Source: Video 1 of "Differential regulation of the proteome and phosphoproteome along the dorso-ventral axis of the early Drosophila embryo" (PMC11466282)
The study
The authors compare proteins and phosphorylation sites between dorsal, lateral and ventral cell populations of the embryo around gastrulation, using mutants that stand for each population. They then test what microtubules do in the different regions by injecting live embryos with Colcemid, a drug that depolymerises microtubules.

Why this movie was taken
It is the ventral-side member of a set of three (ventral, lateral, dorsal). Left: embryo injected with water (control); right: embryo injected with Colcemid. Membranes are green (EGFP-CaaX) and nuclei magenta (H2Av-mRFP1). For each embryo the upper strip appears to be the Z re-slice (cross-section view, embryo surface at the top) and the lower strip the surface view; the caption does not spell out this layout. The printed clock is in minutes, from -29' to 10'; in the matching figure, time 0 is the onset of gastrulation. The period covers cellularization and early gastrulation, when the ventral furrow normally forms. Scale bar 10 µm.

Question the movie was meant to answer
Do nuclear position, cell shape and tissue shape on the ventral side differ between water- and Colcemid-injected embryos, and if so, when and how?

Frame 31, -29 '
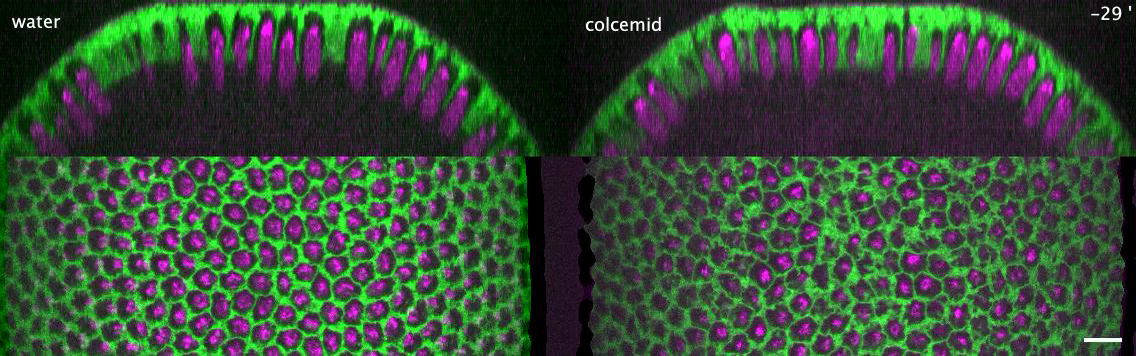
The ventral side of the embryo is building an epithelium: about 6,000 nuclei share one cytoplasm beneath the surface, and plasma membrane grows inward between them to make tall columnar cells. From other work, microtubules nucleated by centrosomes on the apical side of each nucleus form an inverted basket around it, helping to hold and shape the nucleus and to deliver membrane. The ventral cells, the future mesoderm, then constrict their apices through actomyosin and fold inward. Colcemid tests how much of this sequence needs microtubules.

Both embryos are now cellularizing, with no furrow. H2Av marks a single row of elongated nuclei close to the surface, though axial blur probably exaggerates their length, and the EGFP-CaaX membrane reaches down beside them.

The water embryo has an orderly array, each nucleus centred in a similar-sized polygonal compartment. In the Colcemid embryo the array is already less regular near the midline: nuclear profiles vary in size, some compartments are small, and broad patches of membrane signal lie between them. Probably some nuclei have lost their anchorage and shifted sideways or in depth, so that the optical section cuts them at different levels. Gaps in the nuclear row are weak evidence, since the water re-slice has them too. With no pre-injection frame, prior differences between the embryos cannot be excluded.

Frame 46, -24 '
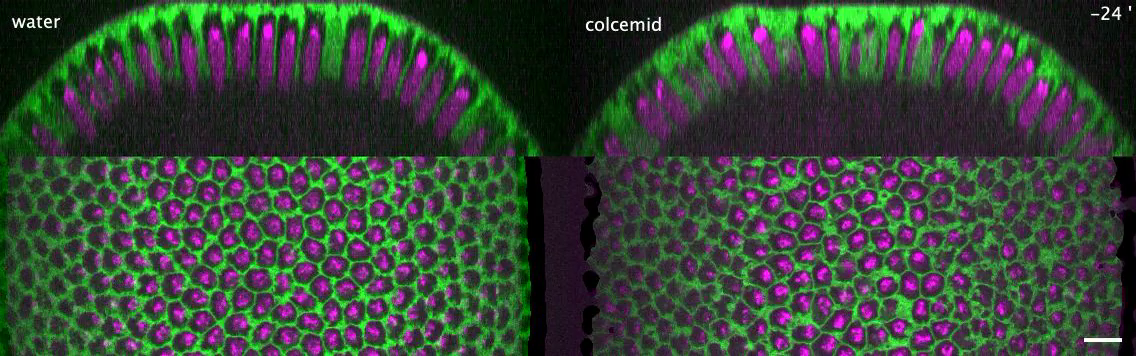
Both embryos are still cellularizing, and the ventral tissue has neither constricted its apices nor begun to fold. EGFP-CaaX membrane grows steadily inward between the nuclei in both, from about 16 to 20 µm below the surface in water and from about 17 to 21 µm in Colcemid. That is close to 0.8-0.9 µm per minute in each, so the drug is not visibly slowing ingression at this stage. The front now lies about level with the nuclear bases in water and slightly below them in Colcemid.

The other main change is in the Colcemid embryo. Near the midline, where membrane patches had separated small, uneven compartments, more cells now show a clear outline around one bright H2Av nucleus. Some membrane-rich patches remain between them, and the array is still less even than in water. This weakens my earlier suggestion that nuclei had lost anchorage: either compartments are partly re-forming, or slight tissue movement has brought a different depth or cell group into the section.

In the water embryo, a gap in the nuclear row fills in on one flank while the surface array stays regular, so that gap probably reflected which cells the re-slice crossed. In both embryos nuclei remain elongated and in one row, so Colcemid has not caused wholesale nuclear displacement by this stage.

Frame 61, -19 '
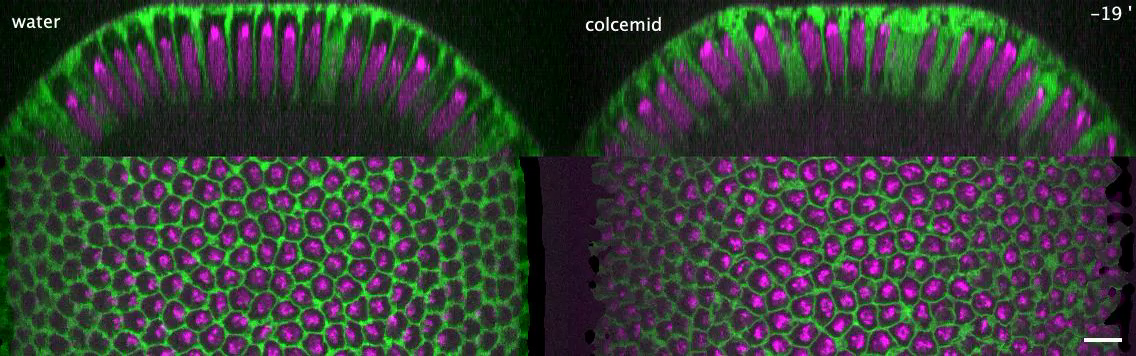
Cellularization advances in both embryos as lateral membrane grows past the nuclei. In water the membrane front moves from about 20 to 26 µm deep, now well below the nuclear bases. In Colcemid it moves from about 21 to 25 µm, and the tips that ended near the nuclear bases extend beyond them as fine lines between neighbouring cells. The drug has therefore not stopped ingression, though it may slow it slightly. In other work, inhibitors showed that microtubules are needed for membrane growth early in cellularization but not late (reviewed in PMC4011086), so these embryos may already be past the sensitive stage; surviving microtubules are an alternative.

The Colcemid compartments continue to even out gradually. Most midline cells now have a clear outline around one nucleus, which favours partial recovery of order, although a shift in section depth remains possible.

Apically, the water cells show clearer nucleus-free cytoplasm between separate membranes, whereas the Colcemid embryo keeps a dense, uneven membrane layer above its nuclei. Perhaps its apical membrane folds are being used up less evenly. Nuclei remain in one row in both, with no apical constriction or furrow yet.

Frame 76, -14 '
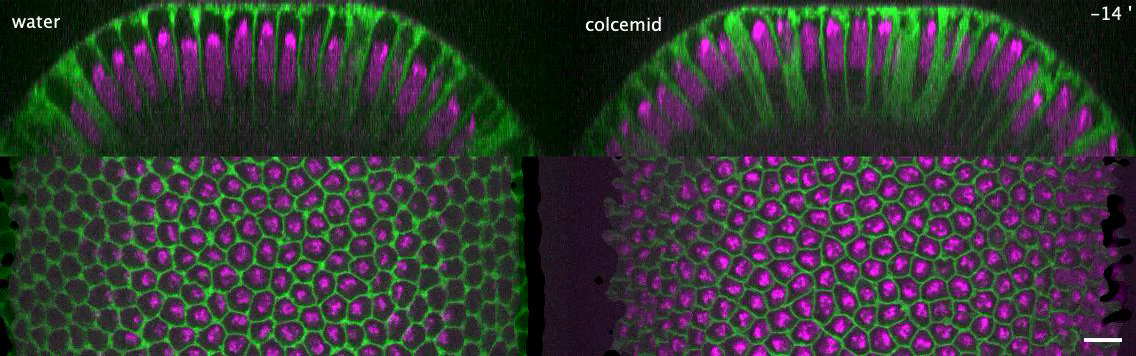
Both embryos have moved further into cellularization, drawing on membrane stored at the apex to lengthen their lateral sides. EGFP-CaaX lines run well below the nuclear bases, reaching about 33 µm in water and 30 µm in Colcemid, while the apical membrane thins: the dense layer above the Colcemid nuclei becomes shallower, and the surface outlines sharpen in both. Ingression is now somewhat faster than before in both, which fits the faster late phase known from other work (PMC5786337), in which apical folds flatten as furrows deepen. It also suggests the uneven Colcemid layer was a reserve used later, not a lasting block.

The Colcemid midline has now lost most of its membrane patches, and cells form a nearly continuous polygonal sheet with one nucleus each, so the early disorder was largely transient.

Nuclear position starts to differ. Nuclei stay in one row in both, but the water midline nuclei sink by about 2 µm under growing nucleus-free cytoplasm, while the Colcemid nuclei rise by about 1 µm toward the apex. In the surface section H2Av disappears from many water flank cells but stays in nearly all Colcemid flank cells, in agreement. Probably apical microtubules help keep nuclei away from the apex. Neither embryo shows apical constriction or a furrow.

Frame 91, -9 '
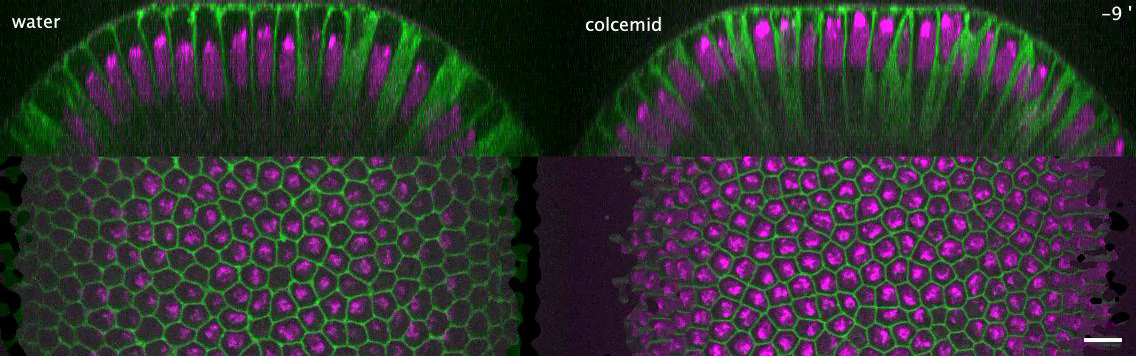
The two embryos diverge further in where their nuclei sit. In water, nuclei settle a little more from the apex as the cells lengthen: the nucleus-free cytoplasm above them becomes clearer, and H2Av fades from most flank profiles and from about a fifth of the midline ones. In Colcemid, nuclei stay close to the apex or shift slightly toward it, and their basal ends rise with them. The re-slice shows their bright tips almost beneath the surface at the midline, and nearly every surface profile contains strong H2Av. Midline nuclear tips are now about 4-5 µm closer to the surface in Colcemid than in water. The tops of both embryos are similarly flattened, so curvature does not explain this offset, although the exact value depends on which cells the re-slice crosses.

If apical microtubules push nuclei basally or hold them below the surface, their loss would leave nuclei where the Colcemid nuclei now lie. A slower, passive failure to sink as the cells lengthen could look the same.

Cellularization continues in both. The thick apical membrane thins further, most obviously in Colcemid, and lateral membrane there extends far below the nuclei. The sheets remain polygonal, without clear midline constriction or a furrow, so the nuclear difference precedes folding.

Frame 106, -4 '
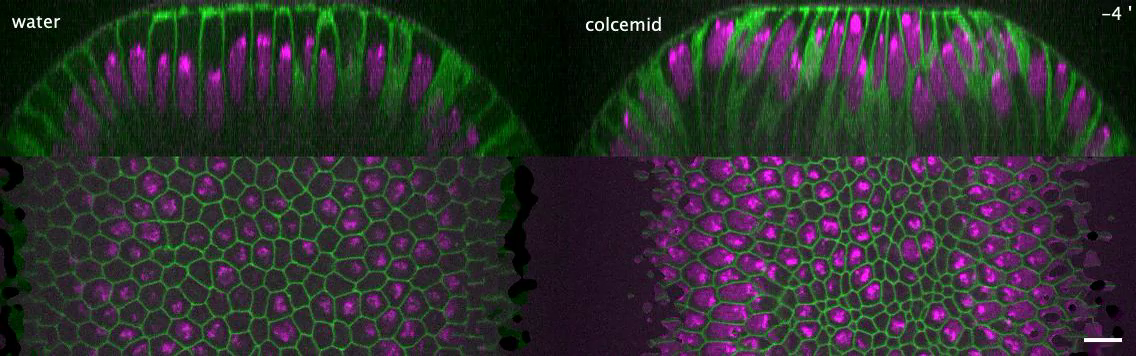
The Colcemid ventral cells have started apical constriction, so shrinking the apex does not require an intact microtubule network. It begins off-centre at about -8' and spreads unevenly: the median midline apex falls from about 37 to 16 µm², yet scattered neighbours stay near 30 µm² with H2Av still at the surface. In the first affected cells, H2Av fades from the surface section while the apex is only about a third narrower, before it becomes very small, and the re-slice shows nuclei dropping to different depths, breaking the single row. Probably actomyosin contraction squeezes cytoplasm and nucleus basally, or nuclei that leave early free the apex to shrink. Flank cells widen toward the constricting zone, consistent with being pulled.

The water cells keep broad apices, narrowing by only about a tenth, but their nuclei are leaving: H2Av falls from about four fifths to one third of midline surface profiles, and nuclear depths become more uneven.

Nuclei can therefore still move basally in Colcemid, which refines my earlier idea: microtubules may coordinate this movement rather than be essential for it. The early start could mean premature constriction. A large staging error is less likely, because lateral membrane had been no deeper in Colcemid than in water at -14'. Neither has a furrow.

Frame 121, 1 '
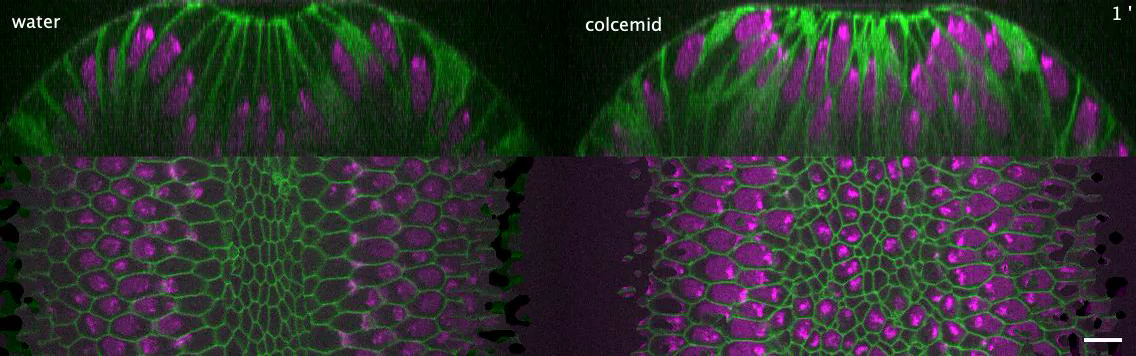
The water embryo's ventral cells now constrict together and overtake the Colcemid embryo despite starting later. H2Av has left nearly the whole midline band by about -2', while the apices are still about two thirds of their earlier area. The apices then shrink quickly, to a median near 15 µm² at 1', mostly across the midline, leaving cells elongated along it. Their nuclei end up deep, more than 20 µm below nucleus-free apical regions, and the surface dips into a groove about 4 µm deep. Probably clearing the nuclei lets contractile actomyosin narrow all the apices together. Flank nuclei do the opposite: H2Av reappears at their surface as these cells stretch toward the midline and become shallower.

The Colcemid cells also pull inward, producing an uneven dip of about 2 µm, but constriction spreads no further after about -2' and stays patchy. Tiny apices lie beside wide ones still filled by nuclei, and midline nuclei are scattered in depth. Nuclei stuck near the apex may physically resist constriction, though weak contraction could equally leave them there. Flank cells stretch in both embryos, so force is transmitted between cells.

Colcemid's early start therefore gave it no lead in folding, so being slightly older alone cannot explain the difference. Microtubules seem to matter most for synchronous nuclear descent and even constriction.

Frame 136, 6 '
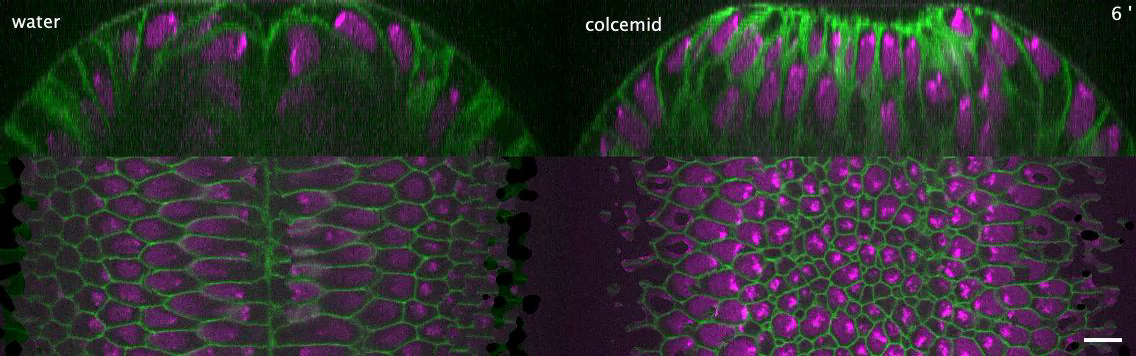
The water embryo completes internalisation of its ventral midline cells, while the Colcemid embryo deepens its dip without folding. In water, the groove deepens until 2', then folds rapidly: the constricted cells leave the surface by about 3', and the flanks meet by 4', narrowing to a midline seam by 6'. Flank cells stretch strongly toward it and keep their nuclei near the apex, so they are probably pulled in rather than actively constricting. The internalised cells are too deep to resolve well.

In Colcemid, the dip grows from about 2 to 4-5 µm and levels off at 4-6', still broad and shallow. Meanwhile its apices relax: the share of very small midline apices falls, and H2Av returns from about a quarter to half of the midline surface profiles. The re-slice supports nuclei lying close beneath the dense apical membrane, although others remain deep, and a shifted section through the dip could exaggerate the return.

Indentation and apical shrinkage therefore come apart. Probably the Colcemid cells still generate some tension but cannot hold or coordinate it, whether because nuclei obstruct their apices or because actomyosin is poorly anchored; the surrounding tissue may also push the sheet inward. The defect is thus more than a delay over this interval.

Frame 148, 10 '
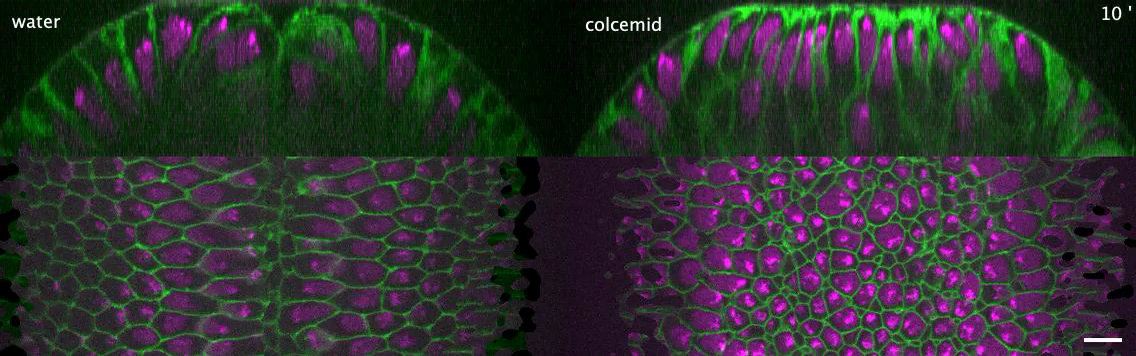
The Colcemid ventral tissue gives up its partial fold. The midline dip shrinks from 4-5 µm to about 2 µm at 8' and is essentially flat by 10'. Over the same minutes most scattered nuclei return toward the apex, forming a crowded row beneath the dense apical membrane, with only a few still deep. Roughly 60% of midline surface profiles now contain H2Av and many are wide, although clusters of tiny apices persist. The nuclear return began before the dip started to flatten and continues as it does, so the reversal I had treated cautiously now looks real and is not just a section cutting through a deeper dip, although tissue drift changes which cells the re-slice crosses. Probably actomyosin tension is lost or cannot be held across the tissue, and the stretched cells recoil. In other work, inhibiting actomyosin in untreated ventral cells makes constricted apices relax and the groove disappear if it is done early, but no longer stops folding after a transition stage (PMC8896829); the Colcemid tissue behaves as if it never passed that stage.

In water, internalisation holds. The flanks stay joined, and the seam becomes less sharp and straight while neighbouring cells shorten somewhat, perhaps as tension eases after closure. Their nuclei remain near the apex.

Within this movie, Colcemid-treated cells can start constricting, but neither stable nuclear descent nor lasting furrow formation follows.

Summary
Ventral furrow formation turns a sheet of columnar cells into a fold: membrane grows between the nuclei, nuclei leave the apex, and actomyosin, known from other work, shrinks the apices. From -29' to -9' both embryos cellularized at similar rates, about 0.8-1.3 µm per minute to -14', using up apical membrane. The Colcemid sheet began uneven near the midline but became nearly regular by -14'. By then nuclei had begun to sink in water but rise slightly in Colcemid, and by -9' they differed by 4-5 µm. Colcemid cells began patchy constriction at about -8', which stopped spreading by -2'. Water cells started later, but nuclei cleared the midline band by -2' and apices narrowed together by 1'; the midline cells internalised at about 3' and the flanks met by 4'. The Colcemid embryo made only a broad dip, 4-5 µm deep at 4-6', while its apices already relaxed; it flattened by 10' as most nuclei returned apically. Microtubules therefore seem to support nuclear descent and even, lasting constriction, more than the ability to start constricting.

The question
Yes, all three differ. Nuclear position diverges first: from about -14', Colcemid nuclei sit closer to the apex. The lateral and dorsal movies of the set show the same apical offset, there from their first frames, so it is not special to this pair. Cell shape follows: from -8' Colcemid apices shrink unevenly, and at 1' tiny apices lie beside wide, nucleus-filled ones, whereas water apices are mostly small and elongated along the midline. Tissue shape differs last: water has a groove at 1' and a closed seam by 6', while Colcemid is nearly flat at 10'. The movie answers what and when clearly for this pair. It answers why only partly, because it shows one embryo each, no microtubules or myosin, and a section depth that can shift.

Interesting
First, nuclei leave the surface section before apices become small, in water and in the first constricting Colcemid cells. Nuclear exit may permit constriction. However, emptied apices are already about a quarter to a third smaller than their neighbours, so exit and narrowing overlap. I am moderately sure of the order but not of cause; track single cells in 3D, and displace nuclei without removing microtubules.

Second, Colcemid cells constrict about five minutes early. In other systems, microtubule loss can release Rho activators, so contractility may rise prematurely. A staging error of that size is less likely, because membrane depth differed by only a minute or two between the embryos, but the drug may itself slow ingression; my confidence is low. Image myosin and a Rho sensor in several embryos aligned by cellularization depth.

Third, Colcemid apices relax and nuclei begin to return from about 3', while the dip still deepens; the dip reverses only after 6', with clusters of tiny apices persisting. Tension may be lost between cells although some cells stay contracted, much as untreated tissue relaxes when actomyosin is inhibited early in folding (PMC8896829). I am fairly sure of the reversal, unsure of the mechanism. Image myosin and adherens junctions, cut the tissue by laser to measure recoil, and inactivate Colcemid with light to see whether folding resumes.

